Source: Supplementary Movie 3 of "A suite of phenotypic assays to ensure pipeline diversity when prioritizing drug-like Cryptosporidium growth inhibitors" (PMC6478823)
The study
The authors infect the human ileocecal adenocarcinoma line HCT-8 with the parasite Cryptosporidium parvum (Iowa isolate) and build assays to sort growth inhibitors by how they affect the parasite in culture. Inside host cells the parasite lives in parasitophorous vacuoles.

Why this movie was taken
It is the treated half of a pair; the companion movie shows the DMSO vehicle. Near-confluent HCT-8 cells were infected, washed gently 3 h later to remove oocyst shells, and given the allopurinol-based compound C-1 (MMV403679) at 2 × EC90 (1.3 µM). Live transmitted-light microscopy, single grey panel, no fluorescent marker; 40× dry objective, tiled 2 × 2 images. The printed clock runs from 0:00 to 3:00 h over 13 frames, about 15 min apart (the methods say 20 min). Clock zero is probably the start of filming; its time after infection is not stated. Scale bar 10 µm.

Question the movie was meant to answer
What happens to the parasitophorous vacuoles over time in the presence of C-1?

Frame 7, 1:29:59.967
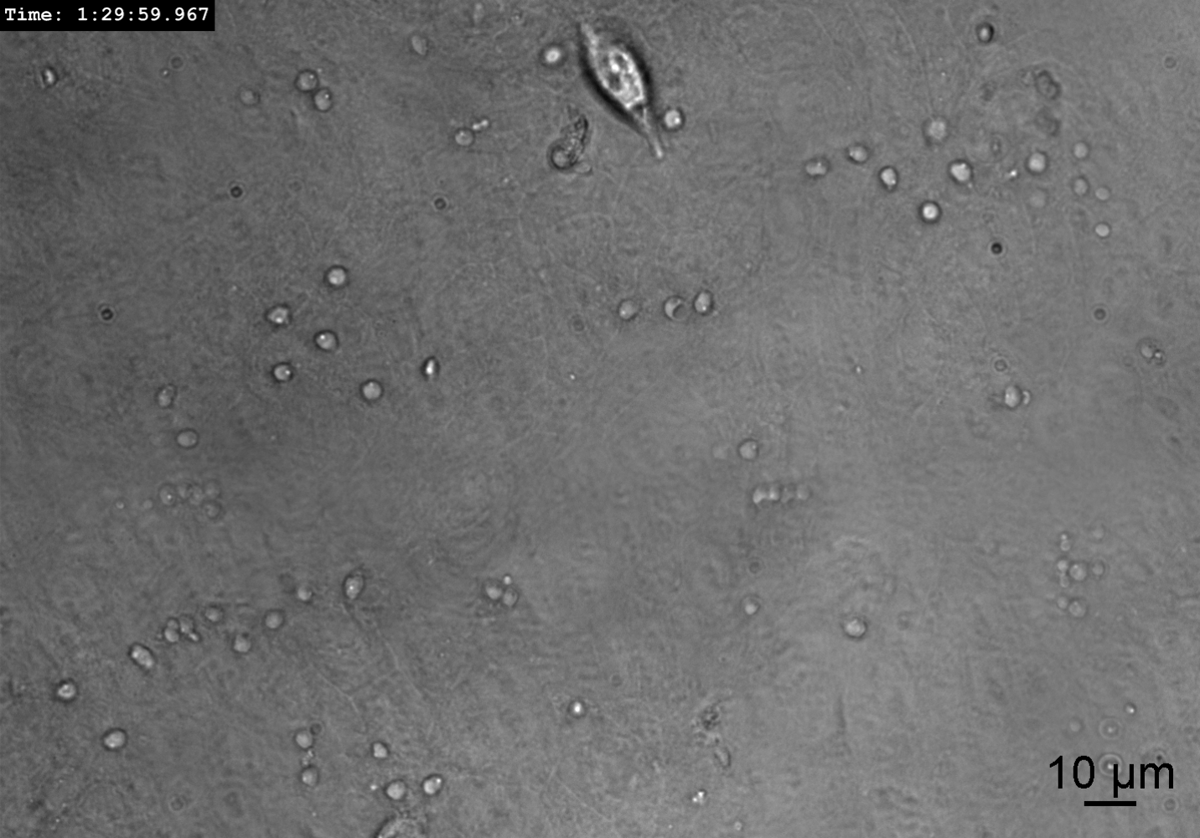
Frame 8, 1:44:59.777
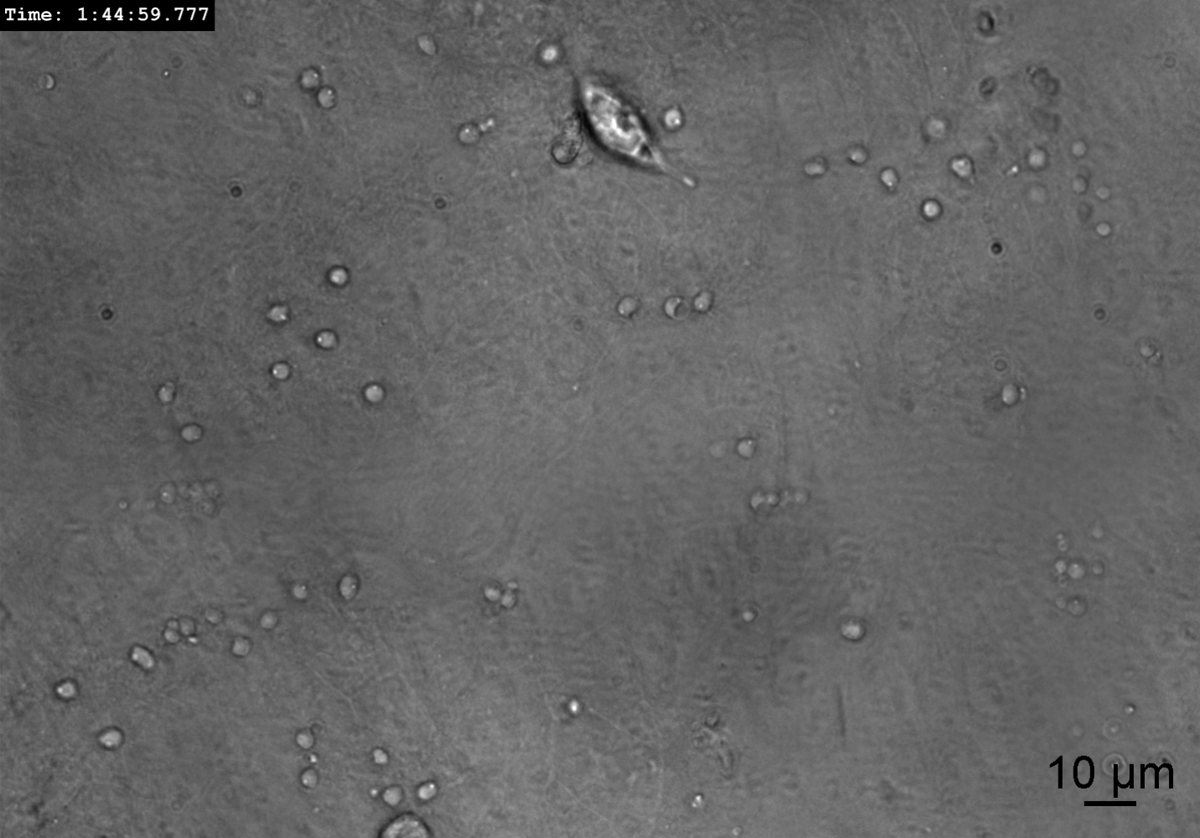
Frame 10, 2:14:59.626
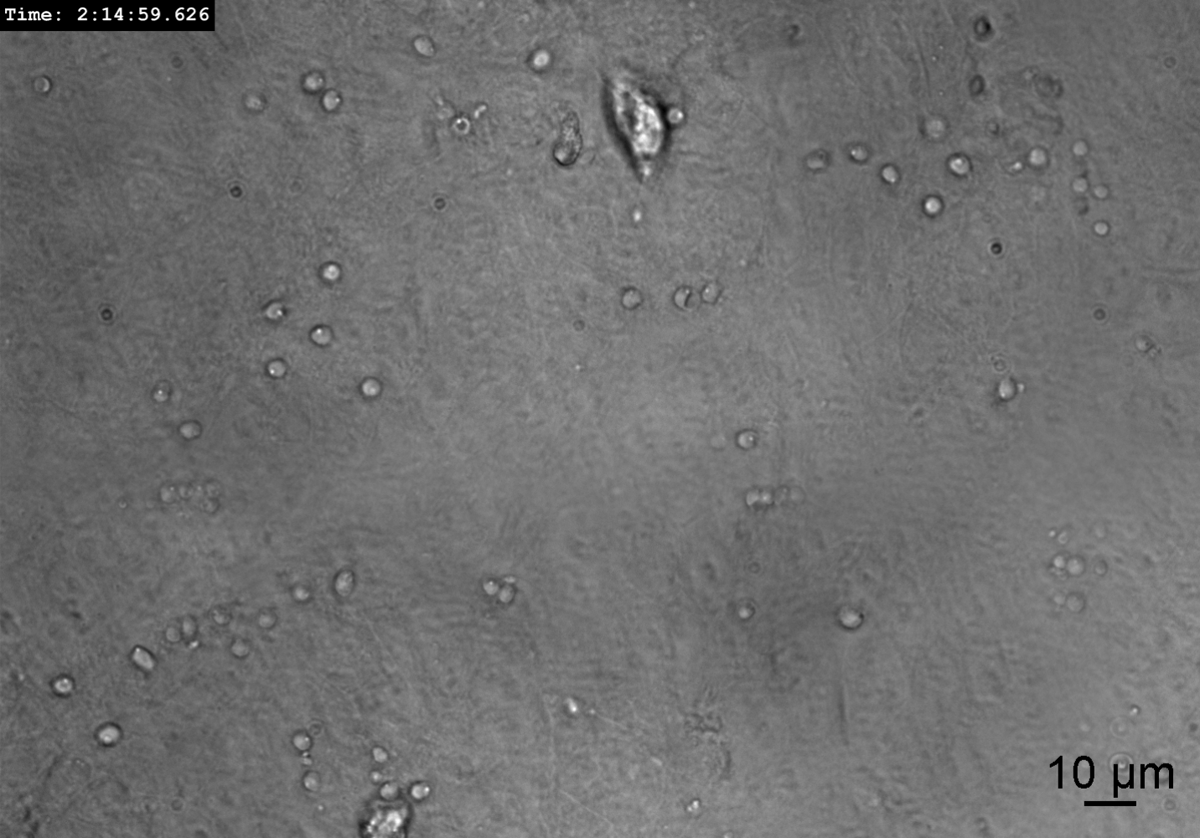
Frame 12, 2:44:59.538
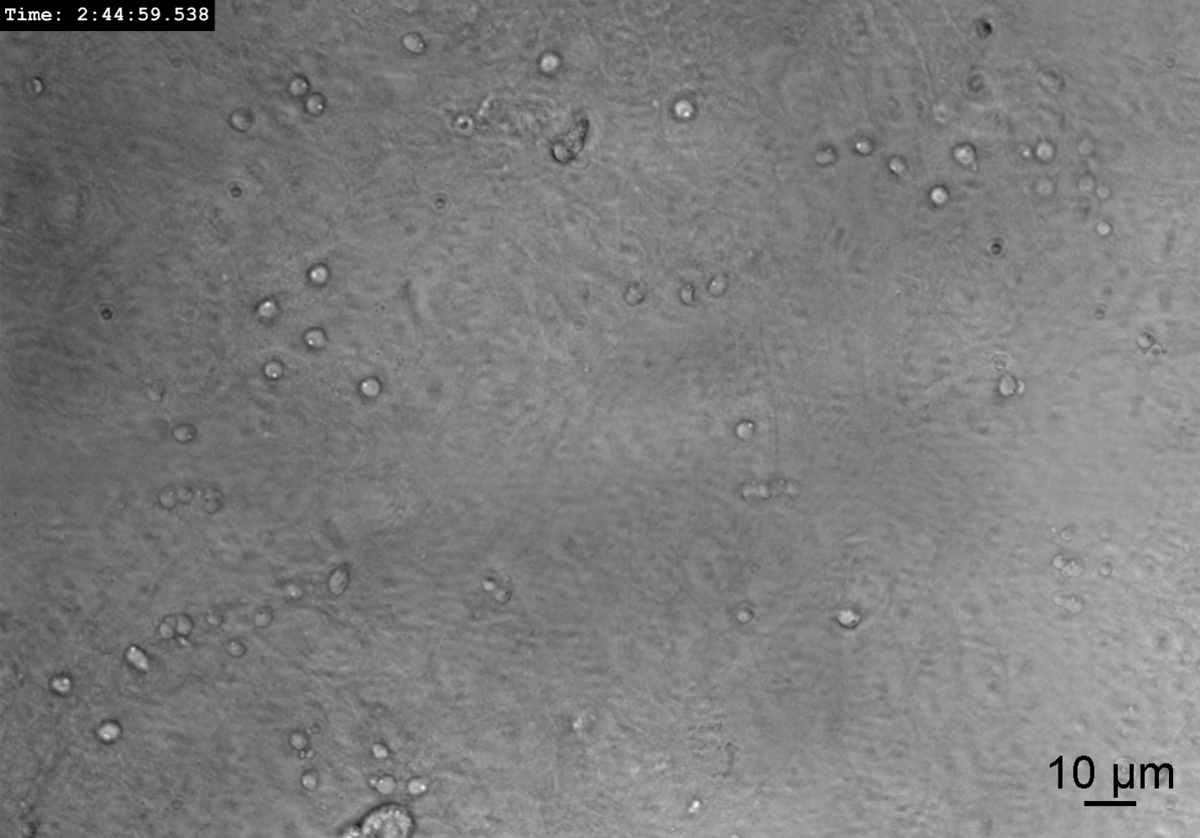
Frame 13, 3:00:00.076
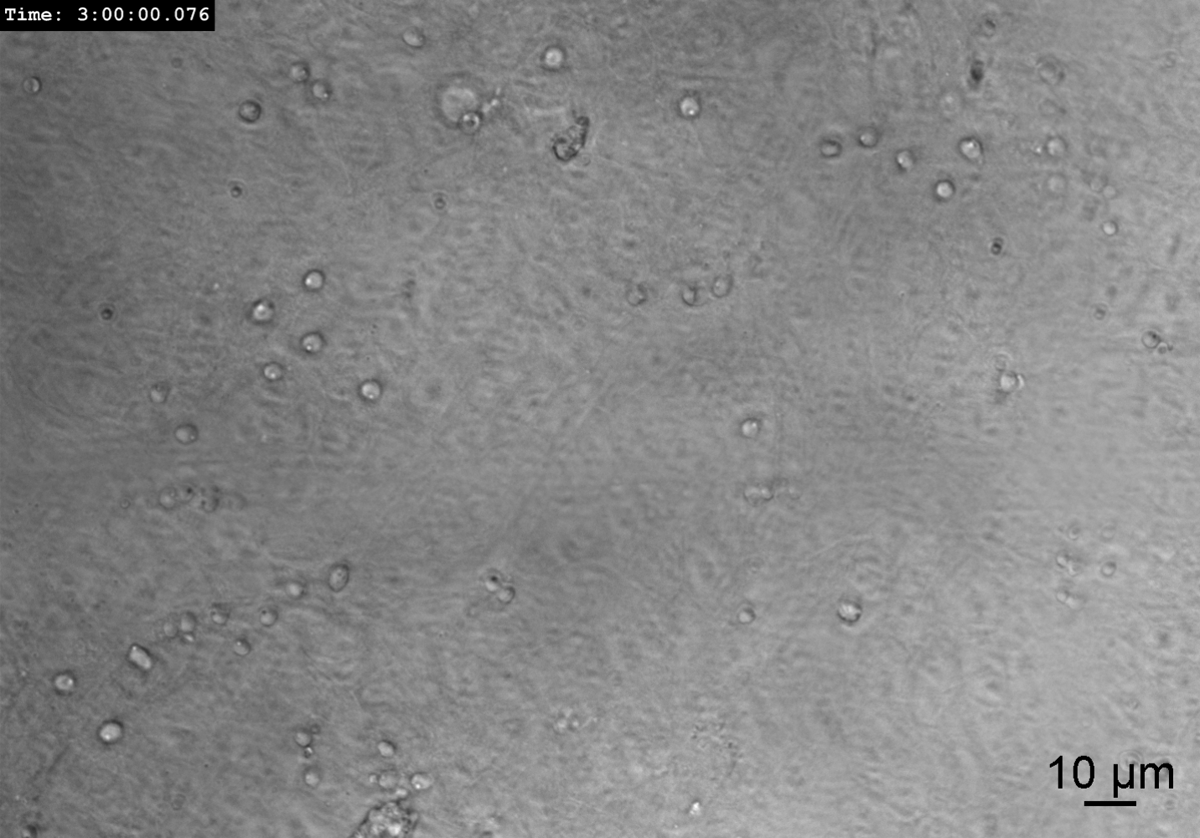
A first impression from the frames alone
One parasite hollows into a ring inside a vacuole that keeps its size. Seen: smooth at 1:45, lumpy at 2:00, then from 2:15 a ring with a pale core and one granule, about 4 µm across and still there at 3:00. Most other vacuoles stay smooth. Inference: the parasite may be degenerating in place under C-1, or forming a peripheral layer of nuclei or merozoites around a residual body. The second would mean development continues without egress. The frames do not decide between them.

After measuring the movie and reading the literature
One parasite vacuole swells and becomes a ring
In drug-treated human cells, 1 of 47 followed Cryptosporidium vacuoles swells by about a third and turns within 30 minutes from a bright disc into a dark-centred ring; one clean similar change occurs without the drug, so the ring is not shown to be a drug effect, and its cause is untested.

What cannot be tested comes first: with no membrane, viability or nuclear marker, no z-stack and 15-minute frames, these files cannot say what the ring is. The claim concerns one vacuole.

That vacuole did change. Of 47 tracked in the C-1 movie, 1 turns from a smooth bright disc (to 1:45) through a lumpy body (2:00) into a ring with one bright granule (2:15 to 3:00). Its core falls about 70 grey levels below its rim while the field median stays positive, so global focus does not explain it.

Two parts of the first description fail. The core is dark, not pale. And the size is not kept: the dark outline grows from about 3.5 to 4.7 µm across, the second-largest growth of 47, where the only larger value is a mis-sampled elongated body. Growth begins before the ring.

The surroundings give limited support for local breakdown. Texture round the vacuole rises 1.29-fold, rank 4 of 47, and the three above it lie beside intruding bright cells; but the rise is modest and starts with the ring, not before it. A pale blister touches the ring only in the last frame. In the DMSO movie rough patches and blisters accompany vacuole losses by eye, and one clean disc-to-ring change occurs, plus one weak case. The texture measure is weak there, and the clean DMSO ring shows no rise at all. Movie 1 shows a clear blister at a filmed egress, with two rings already present.

The best reading, at about even odds, is breakdown of this vacuole or its host cell, leaving a swollen shell. The cause, the order of events and any link to the host are untested. With 1 of 47 under drug and at least one in DMSO, nothing shows a C-1 effect. A meront with merozoites round a residual body is unlikely: dark centre, swelling, no later step in 45 minutes, and 91% inhibition of DNA synthesis by C-1. Release of some merozoites is not excluded, since egress takes under 10 minutes, but none was identified.

The paper says C-1 inhibited egress, and the movie description says no rupture was observed. Fig. 4b crops to another cluster at 12 h and 14 h 45 m; Fig. 4c plots a fall in vacuole number under C-1 from 13.5 to 15 h. This event is not mentioned in the passages read. The nearest paper opened, PMC9015140, already warns that egress and host lysis are hard to tell apart. What remains is a single possible exception to the description.

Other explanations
1) Degeneration of an intact parasite in place, about 20%. For: the ring and granule persist 45 min. Against drug specificity: 1 of 47 under C-1 and at least 1 clean case in DMSO; parasite death without drug effect stays open.
2) Real rupture with release of some merozoites under C-1, about 15%. For: lumpy frame 9, pieces outside in frames 10-11, late blister, egress window. Against: no set of free crescents and no new vacuole identified by eye; C-1 inhibits DNA synthesis by 91.44% at EC90 (Fig. 3d, a check, replicates spread from roughly 75 to 100%, so a minority of parasites could escape). Egress takes <10 min, so frames could miss it.
3) Living meront with a peripheral layer of nuclei or merozoites round a residual body, about 5%. Against: dark centre with off-centre granule, swelling, no later step in 45 min, DNA-synthesis block.
4) Focus or tilt, about 5%. Against: 46 other tracks do not make such a ring. A local lift of this one vacuole is not excluded without a z-stack.
5) Late-opening oocyst leaving a shell with residuum, about 5%. The size fits. Against: oocysts were pre-triggered, shells washed off at 3 h, filming starts near 12 h.

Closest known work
Nearest: PMC9015140 (opened, passages), live imaging of C. parvum in HCT-8: intracellular stay 12.57 h; loss of fluorescence is indistinguishable from host-cell death or lysis due to another parasite's egress. Same: vacuole fate tied to host-cell breakdown. Differs: fluorescent, no drug, no transmitted-light ring in the passages read. What is left as new is only one unlabelled disc-to-ring change filmed in a C-1-treated culture.
PMC7064746 (opened, passages): inhibitors that stall trophozoites intact to 20 h or block merozoite separation. Differs: other compounds, fixed samples, no ring in the passages read.
PMC7262579 (opened, passages): PKG silencing retains parasites in host cells; no comparable live morphology in the passages read.
PMC11486740 (opened, passages): egress assay adapted from this group; parasite numbers only in the passages read.
PMC5913971, PMC12313074: search hits only, not opened.

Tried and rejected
Global focus or drift: rejected as main cause (47-vacuole control). Collapse-linked jump: displacement 6.1-6.3 px at frames 7-9 is within the field's 90th percentile. Host roughening before the ring: suggested by an eye-picked box, not upheld by the annulus test, which rises only at frame 9. Annulus test at DMSO sites: weak, and negative at the clean DMSO ring. Automated ring detector: swamped by edges, dust and debris, so ring counts are by eye. DMSO tracking: lost vacuoles as they vanished, so no rate. Free merozoites: sought by eye in frames 9-12, none identified.

